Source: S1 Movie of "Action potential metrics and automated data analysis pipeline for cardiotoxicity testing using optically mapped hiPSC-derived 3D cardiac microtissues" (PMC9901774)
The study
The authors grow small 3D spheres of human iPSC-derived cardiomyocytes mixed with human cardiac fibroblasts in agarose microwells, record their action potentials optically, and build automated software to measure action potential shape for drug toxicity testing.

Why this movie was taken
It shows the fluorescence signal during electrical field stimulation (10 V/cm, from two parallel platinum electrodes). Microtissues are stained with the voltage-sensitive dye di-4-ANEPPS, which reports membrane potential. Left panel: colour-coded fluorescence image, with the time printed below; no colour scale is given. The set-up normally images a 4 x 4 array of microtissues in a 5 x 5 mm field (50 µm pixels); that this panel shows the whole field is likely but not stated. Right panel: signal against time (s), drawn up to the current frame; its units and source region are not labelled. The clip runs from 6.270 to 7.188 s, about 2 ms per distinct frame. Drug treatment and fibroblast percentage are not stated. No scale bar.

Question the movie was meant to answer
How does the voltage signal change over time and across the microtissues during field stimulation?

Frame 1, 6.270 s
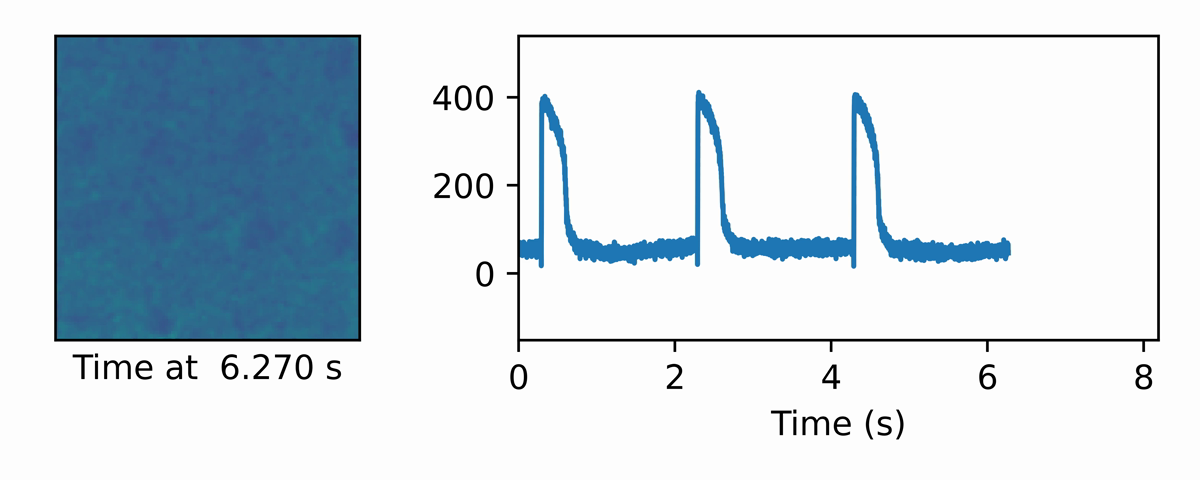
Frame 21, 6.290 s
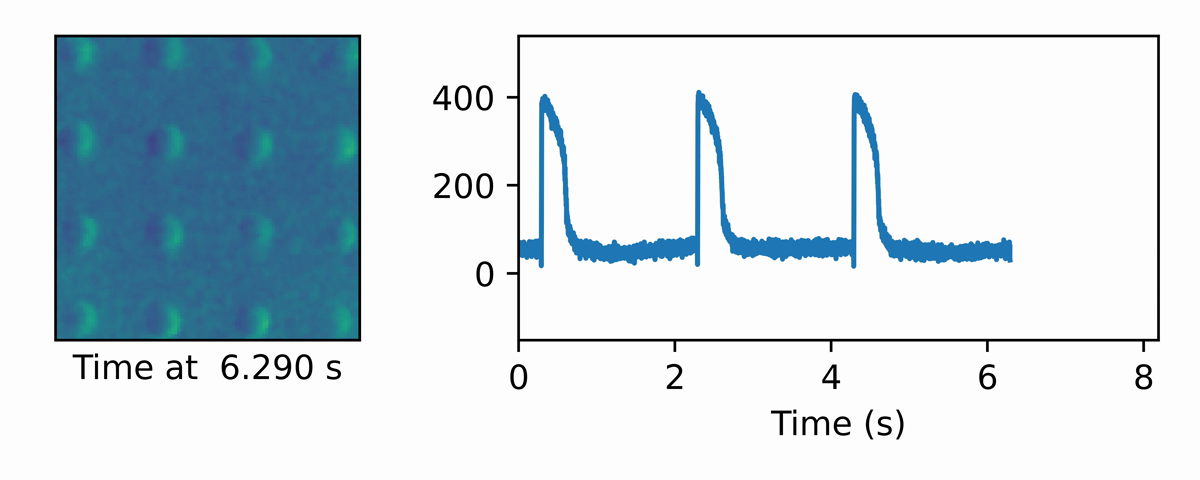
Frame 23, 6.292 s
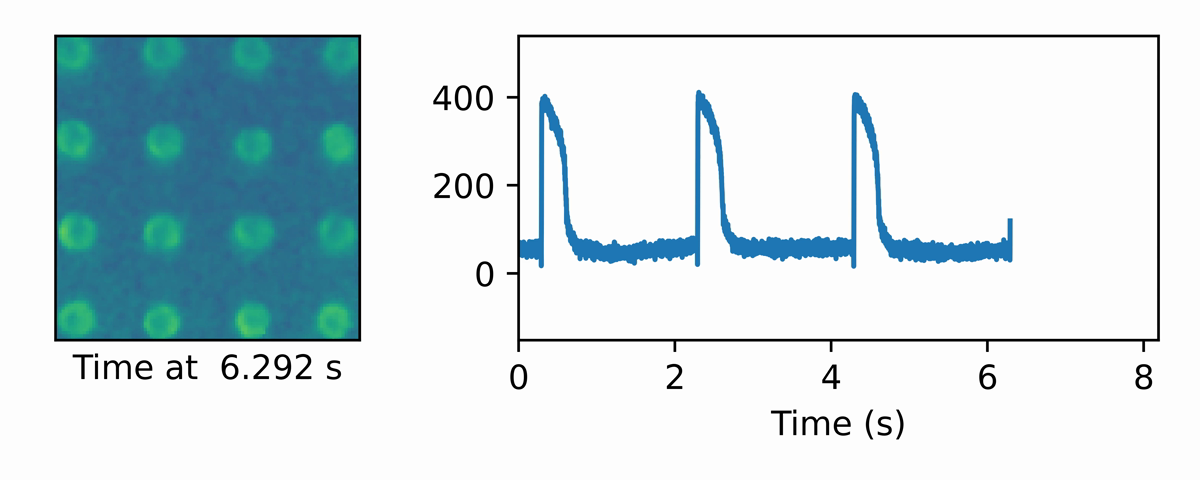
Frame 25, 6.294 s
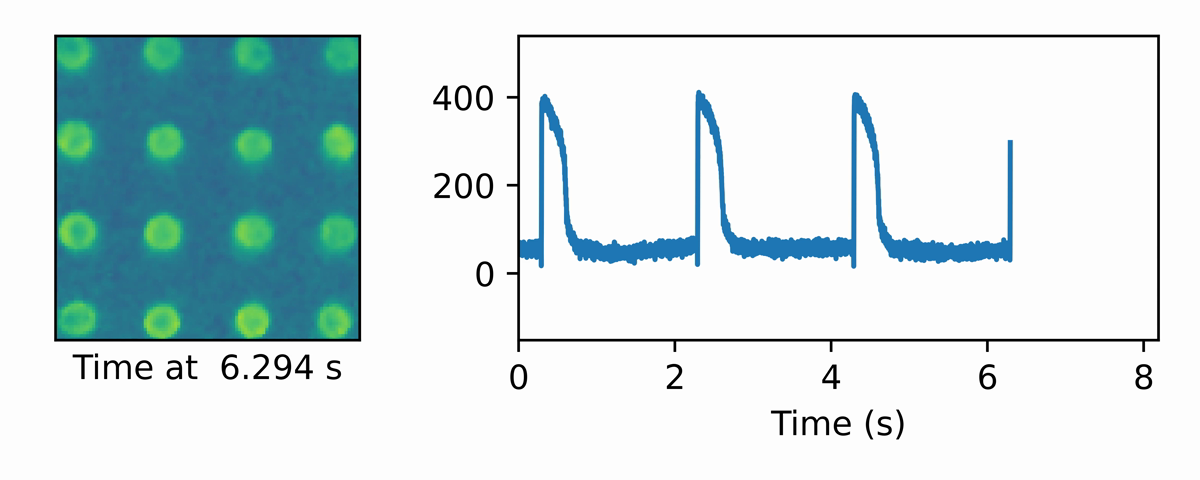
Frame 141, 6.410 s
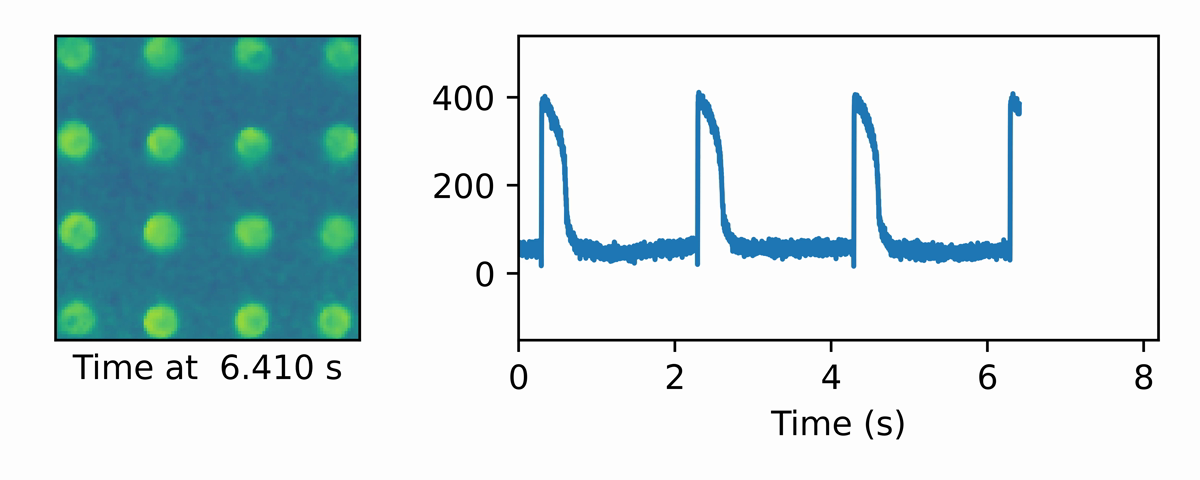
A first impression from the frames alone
Each sphere polarises as one body, fires from one side, and its opposite half then jumps up almost as a block. Seen: at 6.288-6.290 s the same half of every sphere is bright and the opposite half is dark, as a smooth sphere-wide gradient. By 6.292 s the dark half has caught up, and by 6.294 s the two halves are level. Established: field stimulation depolarises the cathode-facing side and hyperpolarises the anode-facing side of coupled heart tissue. Inference: a sphere-wide gradient, rather than a pixel-scale mixture, suggests gap junctions make the whole sphere one electrical unit. The block-like jump could be a fast conducted wave, current spread when the pulse ends, or both. The polarisation could serve as a cheap coupling index for each microtissue, and fibroblast content should change it.

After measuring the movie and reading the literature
Stimulus pulse splits each heart microtissue into halves
For about two frames (4 ms) at the pacing pulse, one side of every tiny heart-cell sphere in this one recorded beat becomes more negative while the other becomes more positive, before the whole sphere fires, an effect the authors already report as the virtual electrode effect.

What cannot be tested comes first. There is one movie and one imaged beat, with no reversed polarity, subthreshold pulse, gap-junction blocker or unstained control, and the pulse is not marked on the frames. The pattern can be measured; its cause cannot be proved from this file.

The pattern is real. At 6.288 and 6.290 s the right half is brighter than the left in 16 of 16 spheres, at three segmentation thresholds; before the pulse and at 6.292 s the sign is mixed. In the 12 better-framed spheres the left half goes to -0.13 of plateau amplitude and the right to +0.14, then -0.01 and +0.41, and both reach about 0.65 at 6.292 s. The top-bottom difference stays near zero. The gradient points the same way in 12 of 12. Background at 6.288 s is unchanged, and there is no saturation or frame repetition.

The authors already report this. The Discussion, the legend and S1 Text describe depolarisation on one side and hyperpolarisation on the other as a virtual electrode effect, with faster rise in the hyperpolarised region. I could read the S2B legend but not open its image. The legend of the movie names the left as depolarised; the movie shows the reverse.

That each sphere fires from one side is partly supported. The right pole reaches half amplitude first in 12 of 12, by about 1.4 ms, but imposed polarisation contributes to that lead. Centre and left pole then rise almost together, about 0.1 ms apart. A slow wave of constant speed would not do this. Field removal or reversal with near-uniform firing fits better, but 2 ms frames cannot separate these from a fast wave. The reader did not consider that the pulse is biphasic.

I first argued that the left pole overtakes the centre. Re-testing weakened this: 9 to 11 of 12 spheres depending on the region drawn, similar differences across the field axis, and no consistent lead over the right pole. I do not claim it.

The coupling inference is untested. A polarised surface layer viewed from above would also give a straight gradient, and coarse pixels average cell-sized dipoles (inference).

Recurrence is suggested by trace dips at 3 of 3 earlier upstrokes, although the imaged beat shows no dip beyond noise.

Verdict: confirmed, expected and already in the source paper; low interest.

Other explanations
1. Conducted wave from the right. For: right leads left in 12 of 12 at half amplitude, though imposed polarisation contributes to that. Against: delay right-to-centre 1.4 ms, centre-to-left about 0.1 ms. An accelerating or masked wave is not excluded. About 20%.
2. Second, reversed phase excites the left pole. For: left is above centre at 6.292 s in 11 of 12. Against: 9 of 12, p 0.11 with another ring; the bottom pole is also above centre (9 of 12) and the top below (10 of 12), so differences of this size occur across the field axis too; left exceeds right in only 6-7 of 12, and 1 of 4 uncropped spheres. Not established; about 35%, overlapping with the main explanation.
3. Motion, optical or electrical artefact. Against: opposite signs within each sphere, flat background at 6.288 s, little perpendicular component. Below 3%, but no unstained control.
4. Smooth gradient as coupling evidence. Untested: a thin polarised surface layer following the cosine of the angle to the field would also look linear in projection, and 50 µm pixels, scattering and display smoothing average cell-sized dipoles (inference). The paper's uniform APD and coupling statement is separate evidence.

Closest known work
Nearest: PMC9901774, the source (opened): same movie, same effect, same explanation. Left as new: only frame-by-frame numbers and the apparent left-right swap in the legend.
PMC7194403 (passages opened): optically mapped rat hearts, virtual electrodes following biphasic shock phases to 1000 Hz; whole hearts, stronger shocks.
PMC5366349 (passages opened): bidomain model, paired polarisation at boundaries, make and break excitation; blood vessels, not spheroids.
PMC5929561 (passages opened): fused cardiac spheroids with microelectrode pacing and propagation; no field polarisation in passages read.
PMC5333918 (opening of abstract only): virtual electrodes at conductivity boundaries. Roth 1994, cited by the authors, not opened.

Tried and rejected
Rejected: saturation, repeated frames, whole-field light change, vertical or rim origin of the dipole.
Withdrawn after re-testing: my claim that the left pole overtakes. It is 11 of 12 (p 0.007-0.021) in three ring definitions but 9 of 12 (p 0.11) in a fourth; tests are uncorrected and the spheres share one pulse. Interpolated half-time puts left 0.06-0.12 ms after centre, not before. Bottom is above centre by 0.03, top below by 0.05. Left exceeds right in 6-7 of 12 and 1 of 4 uncropped. The U-shaped pooled profile is therefore not claimed as a two-ended pattern. Plane slope at 6.292 s is -0.0014±0.0034, compatible with zero. No one-way column trend in the dipole.

